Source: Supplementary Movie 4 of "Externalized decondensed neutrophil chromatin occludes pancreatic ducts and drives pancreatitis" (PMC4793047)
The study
The authors study neutrophils and inflammation of the pancreas in mice and in patient samples, and test in culture how human neutrophils respond to pancreatic juice and to its single components, such as bicarbonate.

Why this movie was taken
Pancreatic juice can contain up to about 150 mM bicarbonate, far more than serum. Neutrophils (PMN) freshly isolated from human blood were placed at high density on the bottom of a chamber slide in CO2-saturated, pre-warmed 150 mM NaHCO3 with 5% FCS, and filmed live at 37 °C by time-lapse fluorescence microscopy. Blue is Hoechst 33342, a DNA dye that enters living cells; red is propidium iodide, a DNA dye kept out by intact membranes. The caption also mentions DIC (transmitted light) and 50 µm scale bars, but neither is seen in the first and last frames. Such recordings ran for up to 60 min at ×20 or ×60; the frame interval and the magnification of this file are not stated, and no clock is visible in these two frames.

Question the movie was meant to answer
What happens over time to the neutrophils, their nuclei and their DNA in bicarbonate solution?

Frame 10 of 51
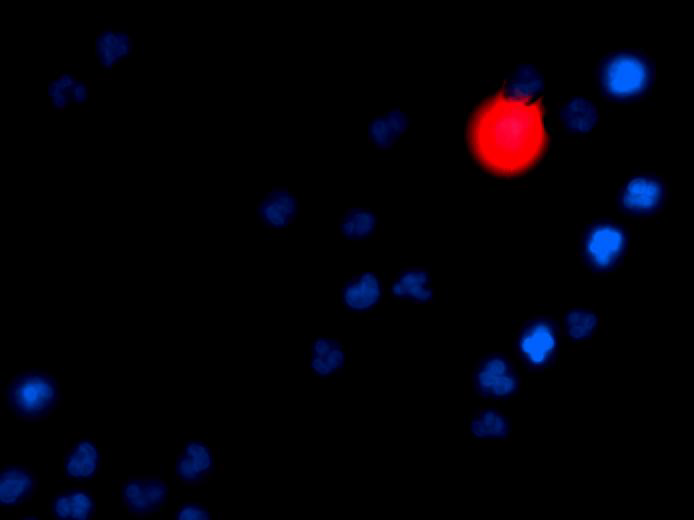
These are human neutrophils, short-lived blood phagocytes whose DNA is packed into a few condensed lobes joined by thin strands. Besides engulfing microbes and degranulating, neutrophils can unpack their chromatin and expel it as extracellular traps (NETs). In other work this involves histone citrullination by PAD4 and neutrophil elastase, and alkaline pH and calcium entry favour it (PMC5767187); a high bicarbonate-to-CO2 ratio raises neutrophil pH and calcium (PMC5145884). The experiment asks whether bicarbonate at pancreatic-juice concentration pushes the cells along this route or another form of death. Hoechst reports DNA in all cells, while propidium iodide reports DNA only where the membrane has failed or DNA lies outside.

Most cells are still intact: about two dozen Hoechst-stained nuclei are compact, many clearly lobed, and exclude propidium iodide. About five stain much more strongly with Hoechst; all nuclei have been brightening as dye loads, so brightness may reflect uptake or retention as well as denser chromatin. One cell has already lost its barrier. Over the preceding frames the only permeable cell in view took up propidium iodide in one lobe, then throughout, and became a smooth globe about twice as wide as its neighbours' nuclei. The globe is saturated, and Hoechst inside it still shows a compact nucleus of ordinary width, so its size does not prove that chromatin has swollen. This could be early NET release, with loosened DNA that Hoechst misses, or simple lysis; no DNA strands are visible.

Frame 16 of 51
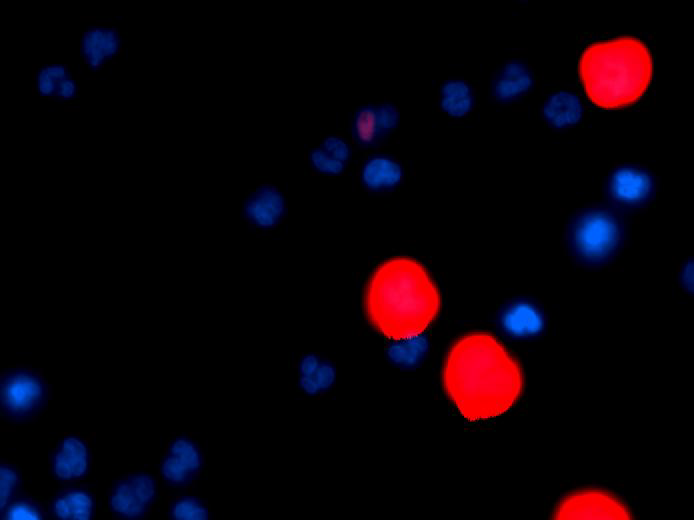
Individual neutrophils are now losing membrane integrity one by one. Two dim, lobed nuclei and one strongly Hoechst-stained nucleus filled with propidium iodide, so strong Hoechst staining is not a required prior stage. In one dim cell and in the strongly stained cell, dye first marked a single lobe or side of the nucleus and reached the rest within one frame, as if it entered near one spot. All three then show smooth globes more than twice as wide as an intact nucleus, but these are saturated: Hoechst inside still shows uneven, lobed nuclei only about 1.1 to 1.3 times their former width. The membrane therefore fails while the nucleus is still lobed, and chromatin then loosens modestly; the wide rim may be glare or loose chromatin that Hoechst misses. That fits rapid lytic death, or a NET-like death with early rupture; no strands are visible. A fourth cell is slower: one lobe has been gaining weak signal since frame 14 without the rest filling, perhaps from a partial leak.

The globe seen earlier drifted out of view, so it was not firmly attached, and another entered from outside. Several intact neutrophils are still crawling, so the population is responding asynchronously.

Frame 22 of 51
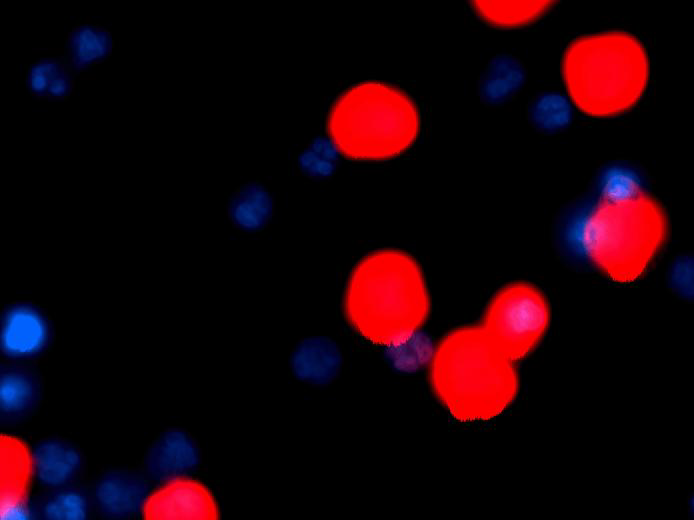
More neutrophils are losing their membrane barrier, and the slow leak now proves to be an early stage of the same death. In that cell, propidium iodide built up in one lobe, reached the next, then within a frame filled the whole nucleus. The resulting globe is saturated and widens quickly, while Hoechst inside it fades and still outlines an uneven nucleus of about its former width. A gradual permeability increase therefore can precede full rupture, over about six frames here instead of one. The lobed neutrophil between two globes is now starting the same slow leak.

A strongly Hoechst-stained neutrophil followed the same route: dye entered one side, then filled the cell. Its Hoechst-bright core stays easier to see inside the propidium iodide halo, probably because it held more dye. Another neutrophil, in the lower cluster, also became permeable. One dye-excluding nucleus has loosened before any rupture: it grew about a quarter wider over four frames and became less clearly lobed, while intact neighbours kept their width, so this is probably early decondensation, though that cell could have lifted out of focus.

Two intact neutrophils crawled away. A drifting globe now overlaps two strongly stained cells and partly hides them; no strands are visible.

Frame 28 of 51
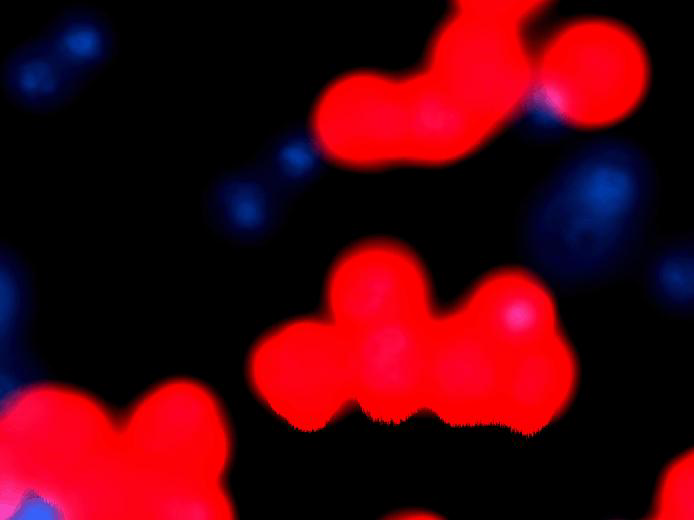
Neutrophil death is speeding up: six more cells lost their membrane barrier, three of them neighbours in the lower cluster within about three frames. Contents spilling from ruptured cells could spread damage, but shared exposure to the same fluid would also explain this.

The nucleus that had been broadening filled with propidium iodide within one frame, its outline still slightly scalloped, and showed a smooth, wider globe one frame later. Loosening before rupture, then fast failure, fits a NET-like order in this cell, unlike those that leaked while still fully compact; both orders may occur here. The slowly leaking lobed cell between globes also filled completely, supporting the leak as an early stage. Hoechst still marks its nucleus inside the merged signal, so filling has not dispersed its DNA.

The globe that overlapped the two strongly stained neutrophils drifted on and joined the upper group; both cells still exclude propidium iodide. Another globe drifted in and now sits against the central group.

Globes fuse in view before focus is lost, as their saturated edges widen into each other; the sudden broadening of all nuclei at the end is lost focus. No DNA strands are visible.

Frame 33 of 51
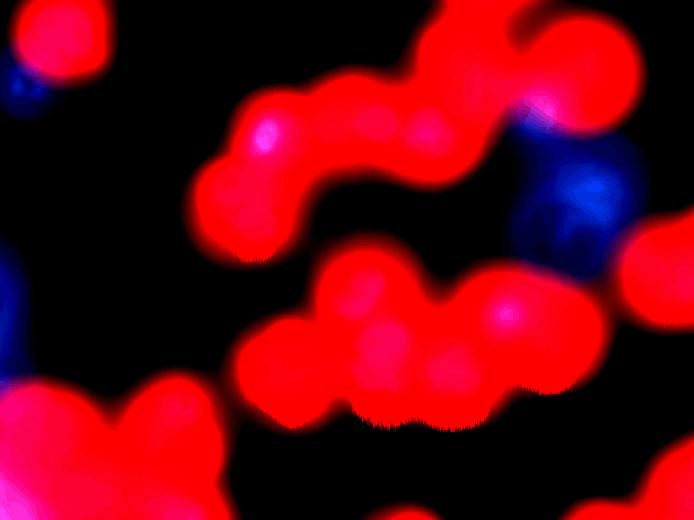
Neutrophil death now reaches most of the remaining intact cells in view, still cell by cell. At least four more became permeable: one of a pair at the upper left, two adjacent cells beside the upper chain, and one at the right edge. A strongly Hoechst-stained cell in the lower-left cluster probably followed.

The adjacent cells show two tempos. One filled with propidium iodide within a frame, widened over the next, then almost stopped. Its neighbour first took up faint signal, filled about two frames after the first, and kept a compact Hoechst-bright core inside a wide halo. Chromatin therefore probably loosens unevenly, although Hoechst brightened across the field, and glare enlarges the halo.

In the upper-left pair, the second cell still excludes propidium iodide four frames after its partner ruptured, so contact with a dying cell does not immediately kill. This favours shared bicarbonate exposure with differing tolerance. The strongly stained cells on the right also survive. No DNA strands are visible.

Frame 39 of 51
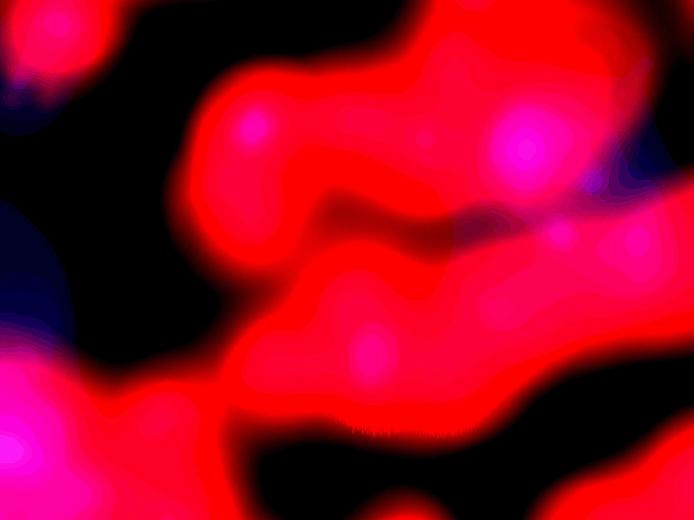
Propidium iodide now reaches the last Hoechst-dominated group on the right, but not every nucleus there has clearly failed. One Hoechst-rich core shows propidium iodide only at its border, then fills within about one frame and afterwards hardly changes. It lies within a nuclear width of the lobed neutrophil wedged beside the upper-right globe and about two widths from the upper strongly stained nucleus, so it is probably the lobed cell, although blur since frame 35 leaves this uncertain. Of the strongly stained pair, the lower is covered over about three frames as signal spreads up from the lower chain, while the upper is only partly overlapped. Both may be failing, or light from adjacent dead cells could explain the overlap, so strong Hoechst staining cannot yet be tied to death or protection.

At the upper left, the surviving partner mostly excludes propidium iodide, with a faint overlap only now that may be an early leak. At the left edge a Hoechst haze, probably from a strongly stained cell now mostly outside the view, also excludes it.

Dead cells merge, and weak propidium iodide signal gradually fills the gap between the chains. Released, spreading DNA could do this, but intact nuclei also broaden and dim, so focus and glare may account for much of it. NET release remains unproven; no strands are resolved.

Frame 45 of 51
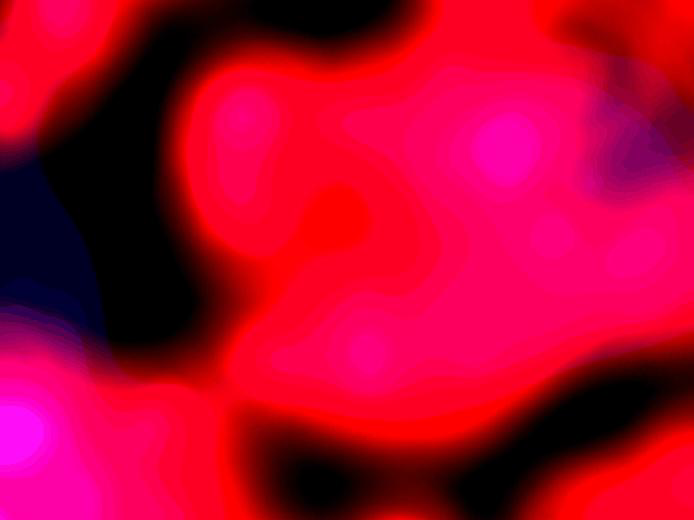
Membrane failure is running out of intact neutrophils to claim. The surviving partner at the upper left, whose faint overlap I read as a possible leak, filled with propidium iodide within about one frame, roughly eleven frames after its neighbour ruptured. It then settled into a broad globe over the next two. That supports a leak followed by rapid rupture, and the long delay again suggests differing tolerance to the shared bicarbonate rather than killing by contact. The Hoechst haze at the left edge still mostly excludes the dye. Among the right-hand cells, the upper strongly stained nucleus and a Hoechst haze beside it gain propidium iodide overlap slowly, with no sudden filling, which could be a late leak or light from dead neighbours.

The dead chains now form one continuous DNA-positive mass, and its Hoechst-rich cores look broader and less distinct. The gap between them did not close in one step: its propidium iodide signal has climbed steadily for about seven frames. Slowly spreading decondensed chromatin would do this, and so would glare from dead cells that keep brightening on both sides. No strands are resolved, but this blur could hide them, so the movie does not decide between lytic death and NET release.

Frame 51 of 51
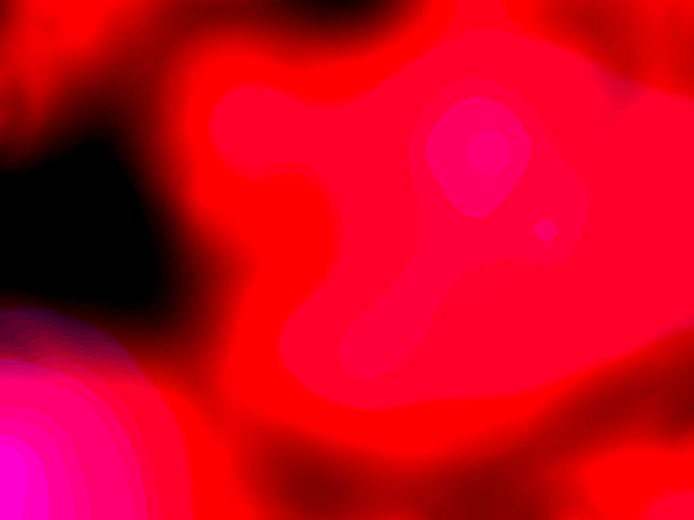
The last areas where Hoechst outweighed propidium iodide, around the upper strongly stained nucleus and the haze beside it, are now largely filled by propidium iodide. This builds up over several frames without the sudden filling seen in earlier ruptures, so a slow leak or light from dead neighbours fits, and the moment this nucleus failed cannot be fixed. The haze at the left edge loses its Hoechst signal without gaining propidium iodide, so the fate of the cell behind it is unknown.

Hoechst fades across the dead mass except in the lower-left cluster, which stays brightest. Propidium iodide can displace or quench Hoechst on exposed DNA, but Hoechst fades abruptly in the same frame as propidium iodide signal fills the remaining gaps, while the dead upper-left cell loses propidium iodide signal. Opposite changes in one frame point mainly to focus or glare, not a burst of DNA release.

Overall, the neutrophils died asynchronously: local leak, rapid filling, then a saturated globe in which the nucleus at first stayed lobed and widened only modestly. That fits lysis and also NET-like death with early rupture, because blur could hide strands. Without a control in this movie, the role of bicarbonate itself remains inferred.

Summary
Human neutrophils in concentrated bicarbonate lost their membrane barrier one by one, and each became a bright propidium iodide-filled globe. At frame 10 nearly all nuclei excluded the dye, and only one globe was present. Through frames 16–22 some intact cells still crawled while others failed, leaving about nine globes in view, some of which had drifted in. Propidium iodide often entered one lobe first, then filled the nucleus, within one frame in fast cells and after about six in slow ones. The globes are saturated: in the first that could be followed, Hoechst still showed uneven, lobed nuclei inside, at most about 1.3 times wider than before, while the globes grew to more than twice that width. Losses accelerated by frame 28 and reached most cells by frame 33. The upper-left survivor filled at frame 40; the strongly Hoechst-stained cells on the right were covered gradually after frame 35, without a clear moment of failure. By frame 51 propidium iodide signal was nearly confluent. Membrane rupture may let chromatin loosen, but high pH, ion shifts or enzymes could each drive it. Lost focus and glare enlarge the late DNA-positive mass. Real time is unknown because the frame interval is not given.

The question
The movie answers partly. It shows clearly that most neutrophils become permeable (frames 10–33). Their nuclei loosen modestly, but smooth, swollen globes are largely an effect of saturation. In another recording of the same solution, with sharper focus, permeable nuclei widen yet stay separate and often lobed to the end, and a few cells survive. Whether DNA leaves the cells is unresolved here. Merging at frames 37–51 would fit DNA spreading between cells, yet blur and saturation could produce it, and no strands are seen. NET release with early rupture and plain lysis both remain possible. The fate of one cell at the left edge is unknown. With no control in view, the movie cannot separate bicarbonate from alkalinity, scarce calcium and magnesium, or light and dye toxicity.

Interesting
First, propidium iodide entered through one lobe in several cells, fast in some and slowly in others (frames 5–22). Small local pores may open before full rupture. Confidence is moderate, from about six cells. Dyes of graded size and gasdermin D inhibition could test this.

Second, most cells that could be followed became permeable while still compact and lobed, whereas in PMA-induced NET formation chromatin decondenses before the plasma membrane ruptures (PMC6138659). One nucleus did widen by about a quarter over frames 18–22 before it failed, while its neighbours did not, so both orders may occur. Confidence is moderate, because local defocus could mimic that widening. Focus-locked, unsaturated confocal imaging with a membrane marker, citrullinated histone staining, and PAD4 or elastase inhibitors would help.

Third, touching cells died far apart: the upper-left partners failed about eleven frames apart, and some strongly Hoechst-stained cells outlasted neighbours while another died by frame 14. Neutrophils may differ in age, dye efflux or pH regulation. The timing difference is fairly certain, its cause a guess. Tracking intracellular pH per cell, after sorting by CXCR4 and CD62L, could test it.

